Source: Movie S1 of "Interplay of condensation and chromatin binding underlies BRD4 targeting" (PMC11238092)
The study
The authors combine live imaging of human U2OS cells with coarse-grained simulations to ask how BRD4's binding to acetylated chromatin relates to its condensate formation. JQ1 is a small molecule that blocks BRD4's bromodomains from binding acetylated chromatin.

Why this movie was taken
It is an example of the Corelet system, in which blue light makes full-length BRD4 tagged with mCherry and sspB bind multivalent iLID-GFP-ferritin Cores. Green should be the GFP Cores and magenta BRD4-mCherry, with overlap pale or white; expression of each varies between cells. The two panels appear to show the same field, with cells shifted, in the two conditions. They are unlabelled: left is probably before JQ1 and right after JQ1 (1 µM, 90 min), following the order in the paper. Confocal imaging; the clock, read as min:s, runs from 00:00 to 01:50 over 23 frames, about 5 s apart. Scale bar 20 µm.

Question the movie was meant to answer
How is BRD4 distributed in nuclei during blue-light activation, and does this differ between the two conditions?

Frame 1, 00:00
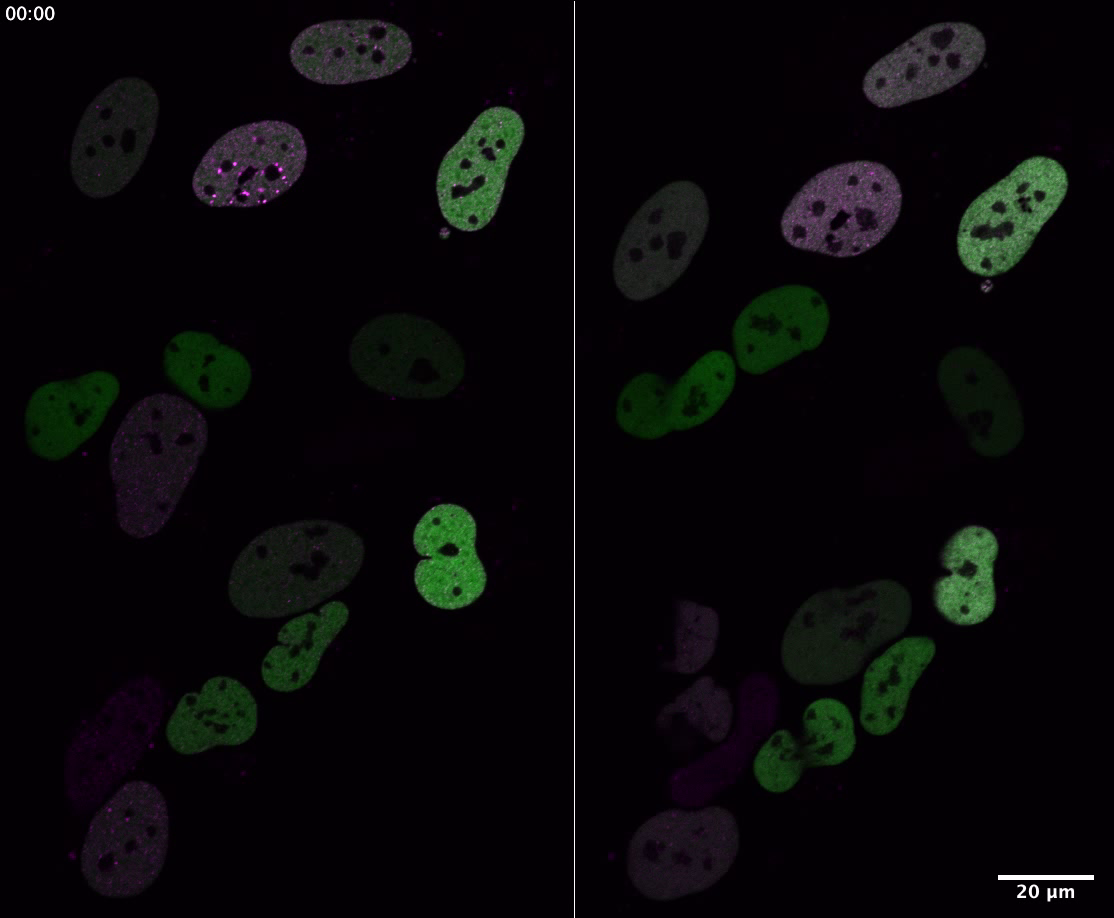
These U2OS nuclei carry a light-switchable version of BRD4, a coactivator whose two bromodomains dock on acetylated histones and whose long disordered tail favours self-association. Blue light opens iLID on the 24-subunit ferritin Cores so that they capture sspB on BRD4-mCherry, turning single BRD4 molecules into multivalent clusters that can condense. The experiment asks whether those clusters still form, and where, when JQ1 (presumably the right panel) keeps the bromodomains off chromatin.

At the start, the Cores are spread through the nucleoplasm and absent from nucleoli, which stand out as dark holes, so little light-driven assembly has yet occurred. BRD4 is already uneven in the presumed untreated panel: one nucleus rich in BRD4-mCherry holds bright foci, several beside nucleoli, and many others are finely speckled. The foci show mCherry without matching Core enrichment, so they are probably BRD4 assemblies that existed before Core capture. In what appears to be the same nucleus after JQ1, only weak, fine specks remain, and BRD4 is smoother in nearly every other matched nucleus too, as expected if chromatin binding helps hold BRD4 in foci and speckle. Cells differ widely in their Core-to-BRD4 ratio. Some Core-filled nuclei hold little BRD4, whereas the two richest in Cores also hold much of it, so their responses should differ.

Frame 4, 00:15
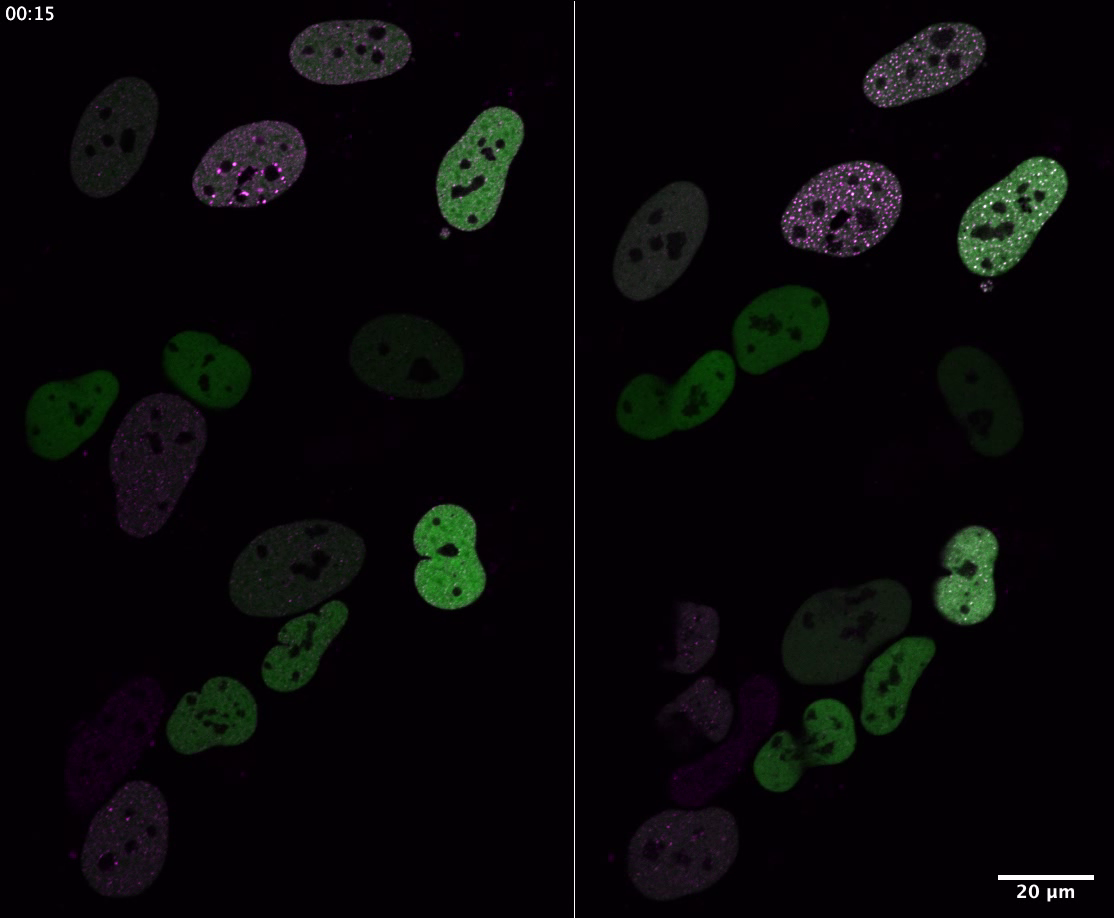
With its bromodomains presumably blocked by JQ1, BRD4 now condenses readily under blue light. In the right panel, the BRD4-rich, uppermost and elongated Core-rich nuclei go from nearly smooth to filled with small puncta within 5 s, and the puncta brighten by 15 s. The lobed Core-rich nucleus lags, with only a few puncta by then. In the Core-rich nuclei the puncta carry both BRD4 and Cores; in the BRD4-rich one, BRD4 dominates. They appear throughout the nucleoplasm but not in nucleoli, suggesting many nucleation sites fed by a mobile pool. Two small nuclei and the lowest one, with modest BRD4 and few Cores, also begin to form puncta, so abundant Cores are not required. Core-rich, BRD4-poor nuclei stay uniform, so Cores alone do not condense.

The BRD4-rich cells before JQ1 respond much less: existing foci persist and fine speckling increases slightly. Acetylated chromatin probably holds BRD4 dispersed on many sites, competing with Core-driven clustering. Some BRD4-containing nuclei also look roughly 15 to 35% richer in BRD4-mCherry after JQ1, so higher BRD4 concentration could contribute.

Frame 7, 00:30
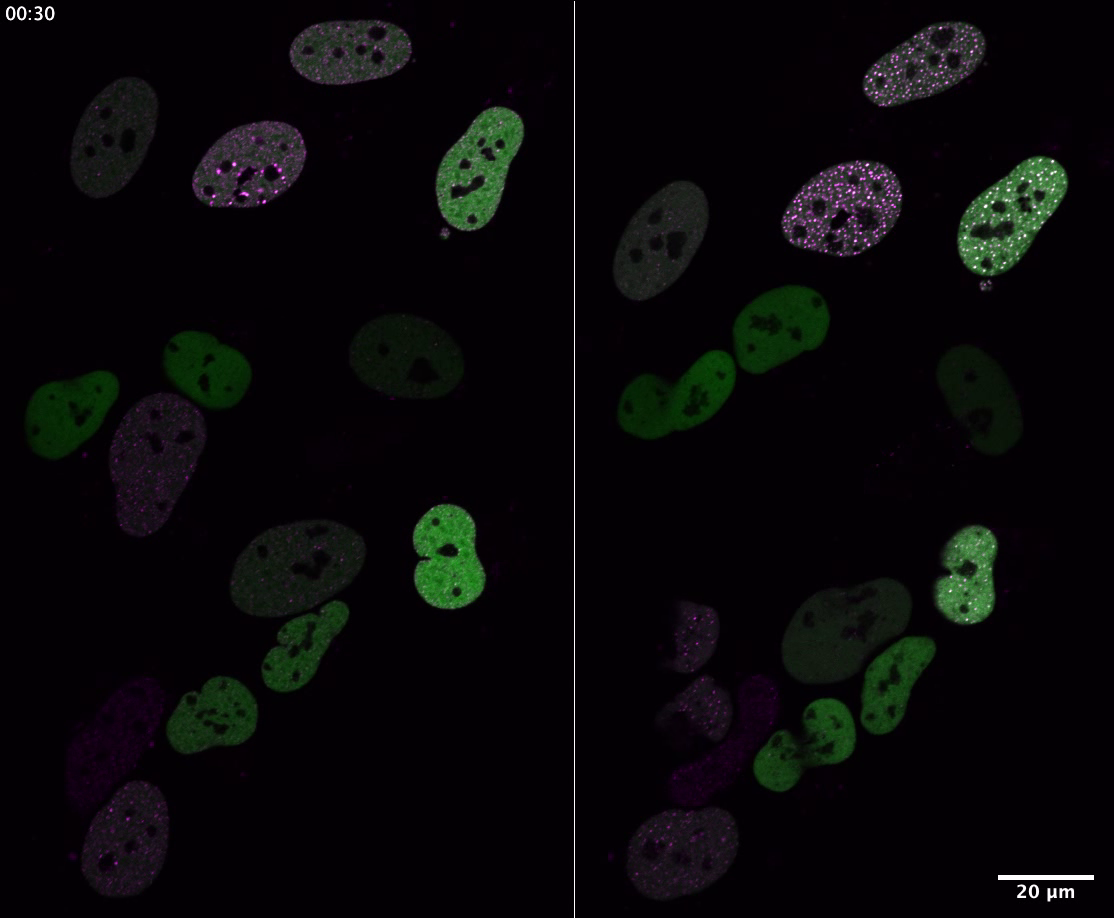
The BRD4-Core condensates formed after JQ1 have moved from nucleation into growth. In the BRD4-rich, uppermost and elongated Core-rich nuclei of the presumed JQ1 panel, the puncta become brighter and more distinct while BRD4 between them thins, by about a third since the start in the BRD4-rich nucleus. Total nuclear BRD4-mCherry barely changes, so each punctum probably grows by drawing BRD4 from the nucleoplasm. The puncta stay small and scattered, some in close pairs, perhaps because the surrounding chromatin limits their movement and merging.

Nuclei with modest BRD4 now differ in an informative way. A dim nucleus that was smooth at 00:15 carries only about four faint specks, whereas the two small nuclei and the lowest one, with similar BRD4 but roughly half the Core signal, already hold 12 to 23 puncta each. Fewer Cores should leave more BRD4 on each one, so this order suggests that BRD4 per Core matters more than Core supply. The Core-filled, BRD4-poor nuclei remain uniform.

Before JQ1, BRD4 keeps its perinucleolar foci and fine speckling, which strengthens only a little. The contrast therefore persists after 30 s of light, making a brief delay in activation a less likely explanation.

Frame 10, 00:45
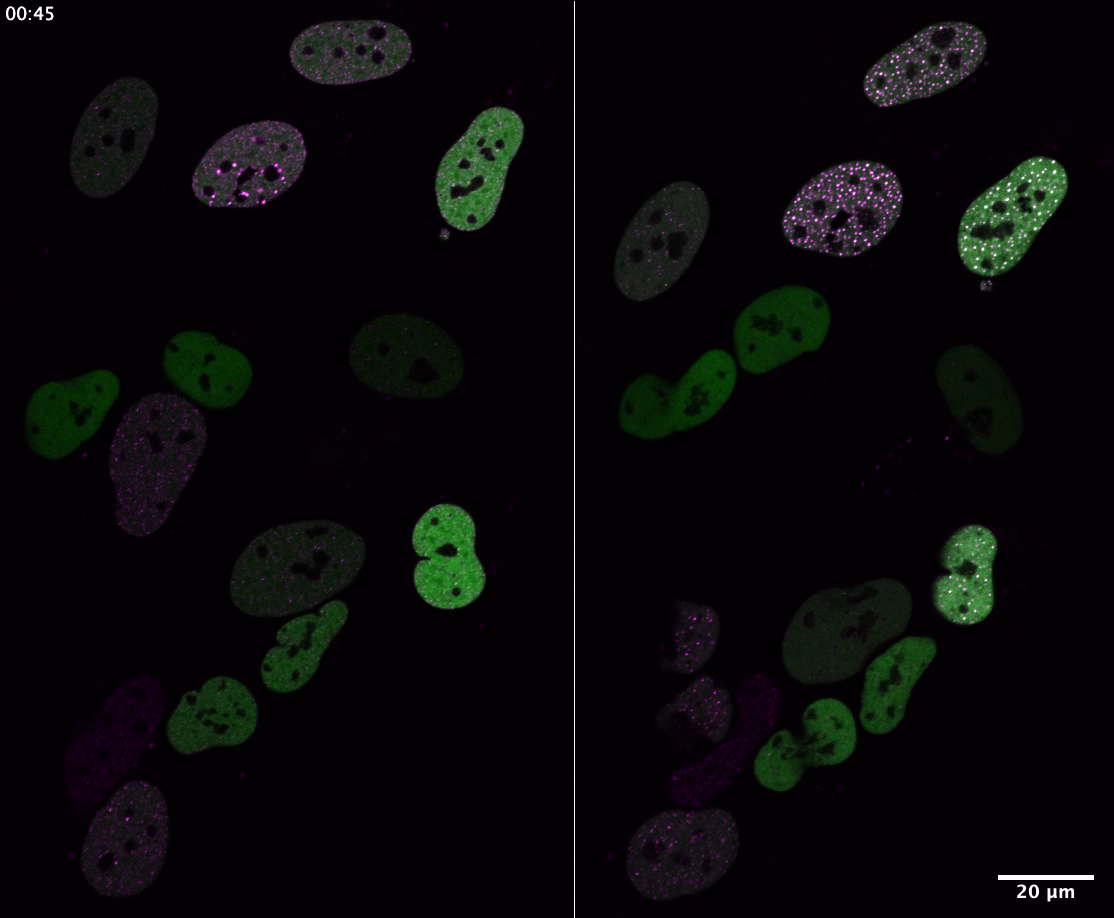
After JQ1, the BRD4-Core condensates have begun to fuse and coarsen. In the elongated Core-rich nucleus, a touching pair becomes one rounder, brighter punctum between 00:40 and 00:45; in the BRD4-rich nucleus, another pair rounds up over 00:35 to 00:45. Total signal over each site stays nearly constant, so these look like mergers, although loss of molecules from small condensates to larger ones may add to the coarsening elsewhere. Comparable Corelets in U2OS nuclei also coarsen slowly after early nucleation, with frequent coalescence (PMC12254321). Rounding into one body suggests that the condensates can flow. Puncta in the two Core-rich nuclei also strengthen. The dim nucleus gains many specks, from about 4 to 17, so nucleation is still under way there, while the BRD4-poor nuclei remain smooth.

Before JQ1, BRD4 still holds its perinucleolar foci and fine speckle, and the matching Core-rich nuclei stay finely mottled. A Core carrying several BRD4 molecules could bind acetylated chromatin at several points at once, so light may tether these clusters more firmly and hinder the encounters needed for growth. That remains a guess, because mobility is not measured here.

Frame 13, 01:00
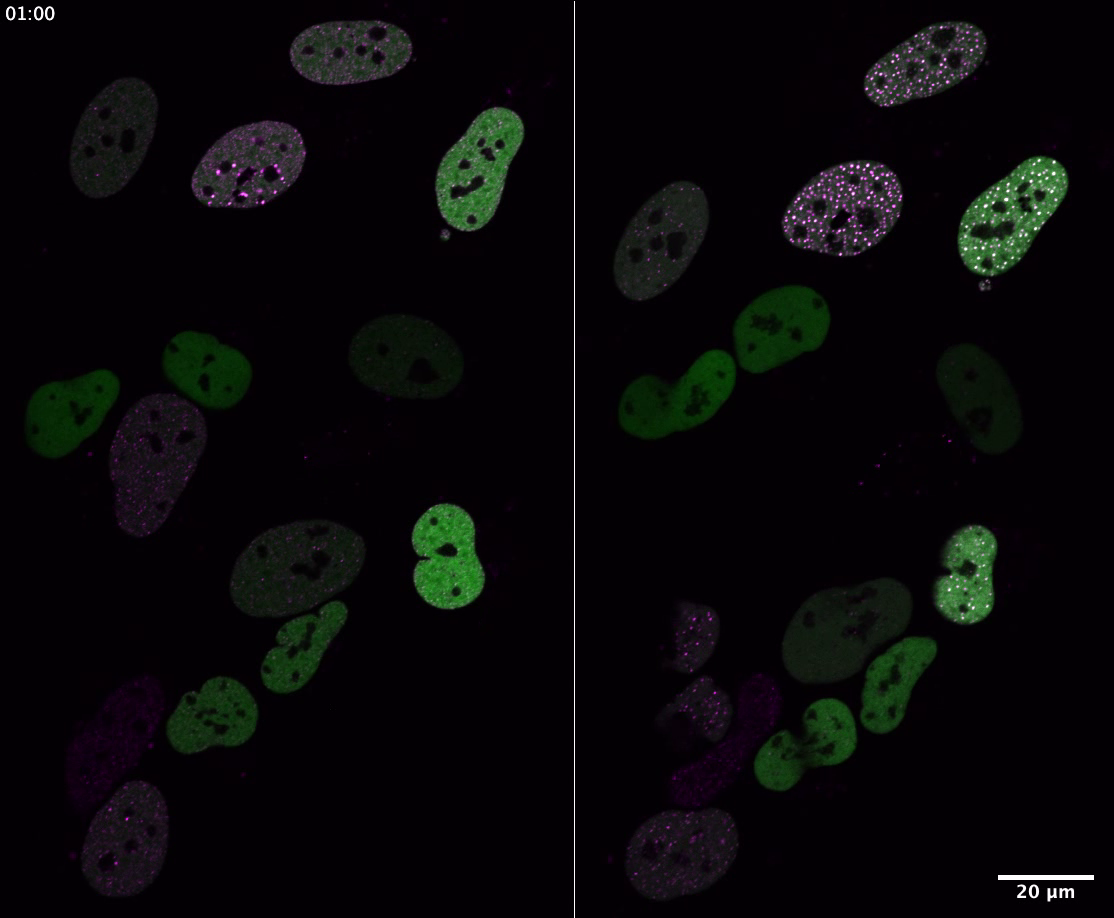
After JQ1, the BRD4-Core condensates are now changing more slowly in the richest nuclei. Over these 15 s most puncta keep their positions and spacing and brighten slightly, and BRD4 between them, which fell steeply in the first 30 s, declines only a little further, so most of the readily recruited BRD4 has probably already been captured. The dim and lowest nuclei go on gaining puncta. Surrounding chromatin probably restrains movement even though JQ1 weakens BRD4's direct attachment to it.

Beside the dimmest Core-containing nucleus, mCherry specks outside any nucleus are now distinct in both conditions, where the first frames showed only a faint diffuse patch. They sharpen during the light without a rise in local mCherry and lack obvious Core signal. Light-driven gathering of a cytoplasmic mCherry pool is therefore possible, although vesicles such as lysosomes, or compression hiding faint early specks, could also explain them.

Before JQ1, BRD4 keeps its perinucleolar foci and fine speckle, which has strengthened most in the nuclei with less BRD4. A full minute of light has not brought the BRD4-rich nuclei of the two conditions together, which favours a lasting difference in BRD4 assembly over slower kinetics, at least on this timescale.

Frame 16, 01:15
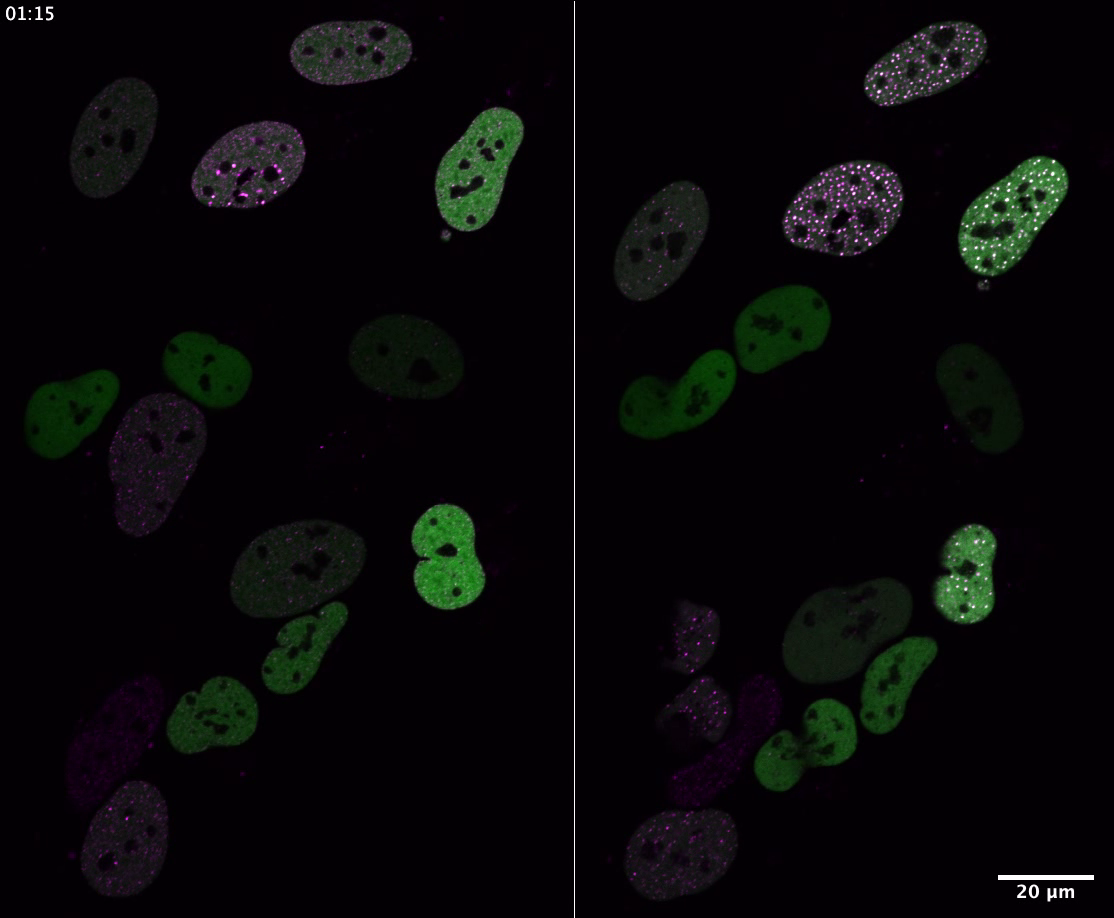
After JQ1, the BRD4-Core condensates are still fusing. In the lobed Core-rich nucleus, an arc of three or four faint puncta draws together over these 15 s and becomes one large, bright punctum, with nearly the same total mCherry, as expected for liquid-like merging. Elsewhere most puncta can be matched and brighten slightly. In the dim nucleus the count rises from about 21 to 33, so it is still nucleating. BRD4 may also exchange with the nucleoplasm, which would need photobleaching recovery to test.

A neighbouring nucleus with faint BRD4-mCherry and almost no Core signal, smooth at the start after JQ1, now carries clear fine specks, and its presumed untreated counterpart has become more speckled too. Cores below the display threshold may be enough, or part of this assembly may need no Cores; the movie cannot tell.

The presumed untreated cells keep their perinucleolar BRD4 foci and fine speckle. One BRD4-containing nucleus there seems to correspond to two smaller nuclei after JQ1 with the same BRD4-to-Core balance, so that cell probably divided between recordings. If so, it supports the assumed panel order, but the two lie about 40 µm from its earlier place, so the match is insecure.

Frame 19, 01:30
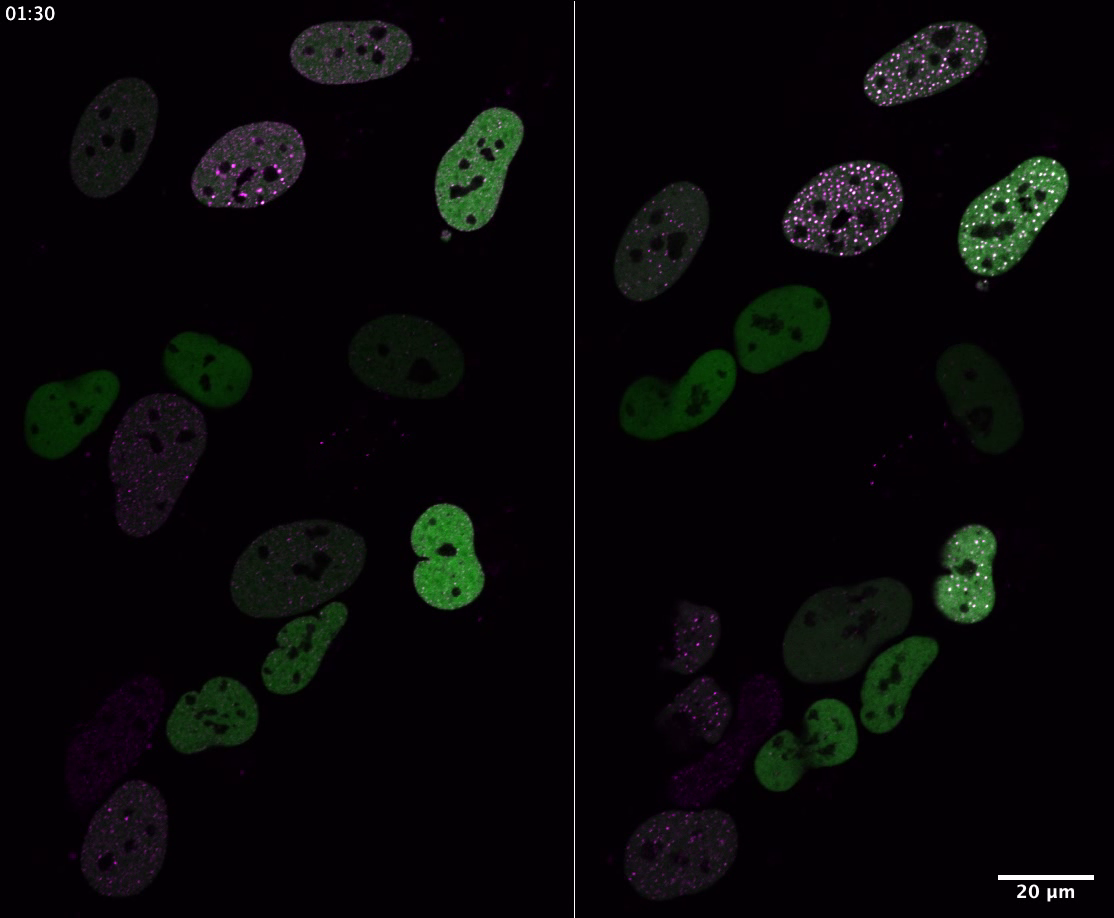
After JQ1, the BRD4-Core condensates coarsen very slowly in the BRD4-rich nuclei: most puncta keep their positions and brighten slightly, as expected for small condensates confined within chromatin. The dim nucleus still gains puncta, from about 33 to 38, and these brighten, so the system as a whole has not reached a plateau. The specks outside nuclei go on moving.

The BRD4-poor nuclei now show the opposite contrast between conditions. Before JQ1, two dim nuclei hold sparse mCherry specks and two moderately Core-rich ones are finely mottled; their counterparts after JQ1, with similar BRD4 levels, are nearly smooth. Some of this untreated texture was present at the start, but light has strengthened it: the larger dim nucleus has gone from fewer than ten specks to about 45, against about four in its JQ1 counterpart. Where BRD4 is scarce, acetylated chromatin therefore probably helps small BRD4 assemblies form, by concentrating BRD4 or seeding them. JQ1 removes that help, and the freed BRD4 may fall below the threshold for condensing. Where BRD4 is ample, the same release permits larger condensates. A focal-plane difference could also hide some faint specks.

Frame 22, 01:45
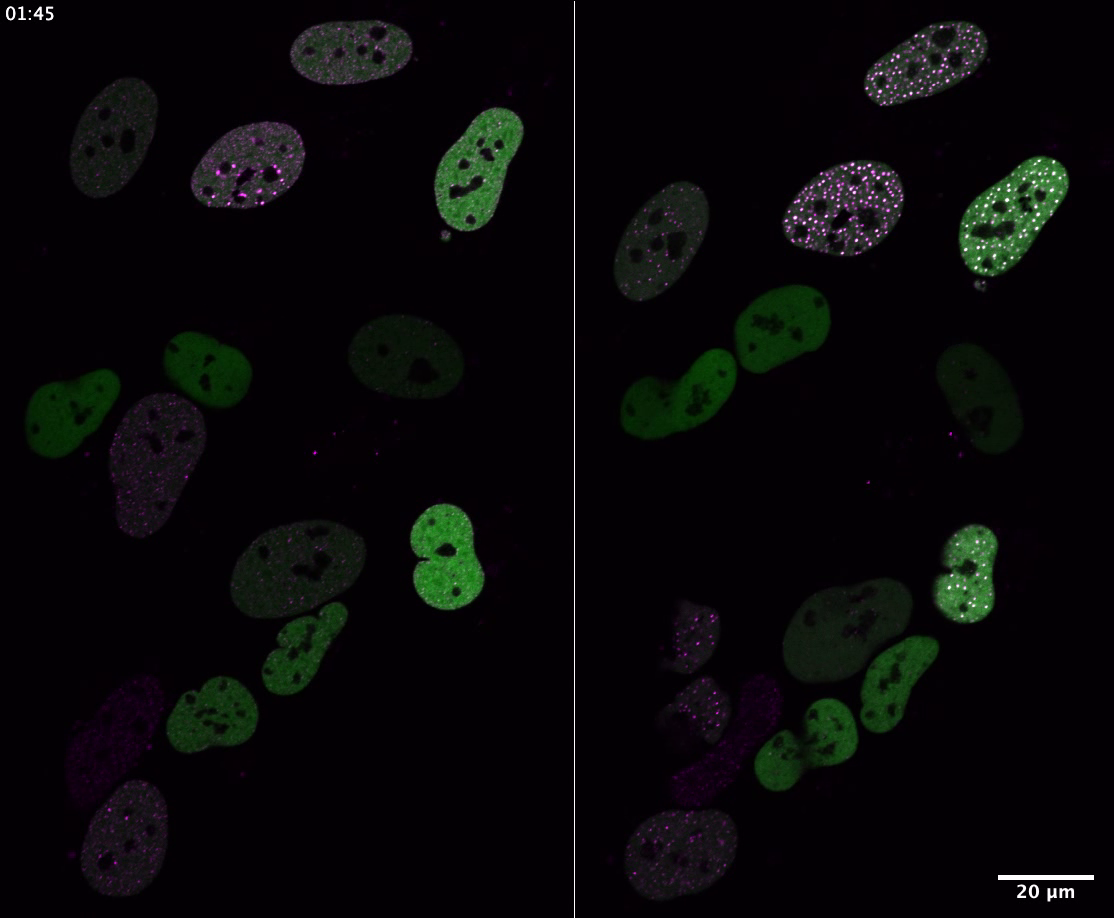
The BRD4-Core condensates after JQ1 continue their slow coarsening. In the BRD4-rich nuclei about nine in ten puncta can be matched across these 15 s while their contrast creeps up, and before JQ1 BRD4 keeps its perinucleolar foci and fine speckle. Meanwhile, mCherry specks outside nuclei shift by roughly a micrometre, and some fade or appear beside the dimmest Core-containing nucleus. Movement on this scale is therefore detectable, and the condensates show much less of it, which is consistent with confinement by chromatin but does not prove it, because the two kinds of body may move by different means.

The lowest BRD4-containing nucleus, which has little Core signal, holds small, BRD4-dominated puncta in both conditions, but with different histories. Before JQ1 it was already speckled at the start and light strengthened it by roughly half; after JQ1 it began nearly smooth, with two or three specks, and now holds 40 to 50. These JQ1 puncta are therefore products of this illumination rather than assemblies that survived the drug. They outpaced those in the dim nucleus, which has similar BRD4 but more Cores, so scarce Cores did not prevent the response, though they leave the puncta poor in Cores.

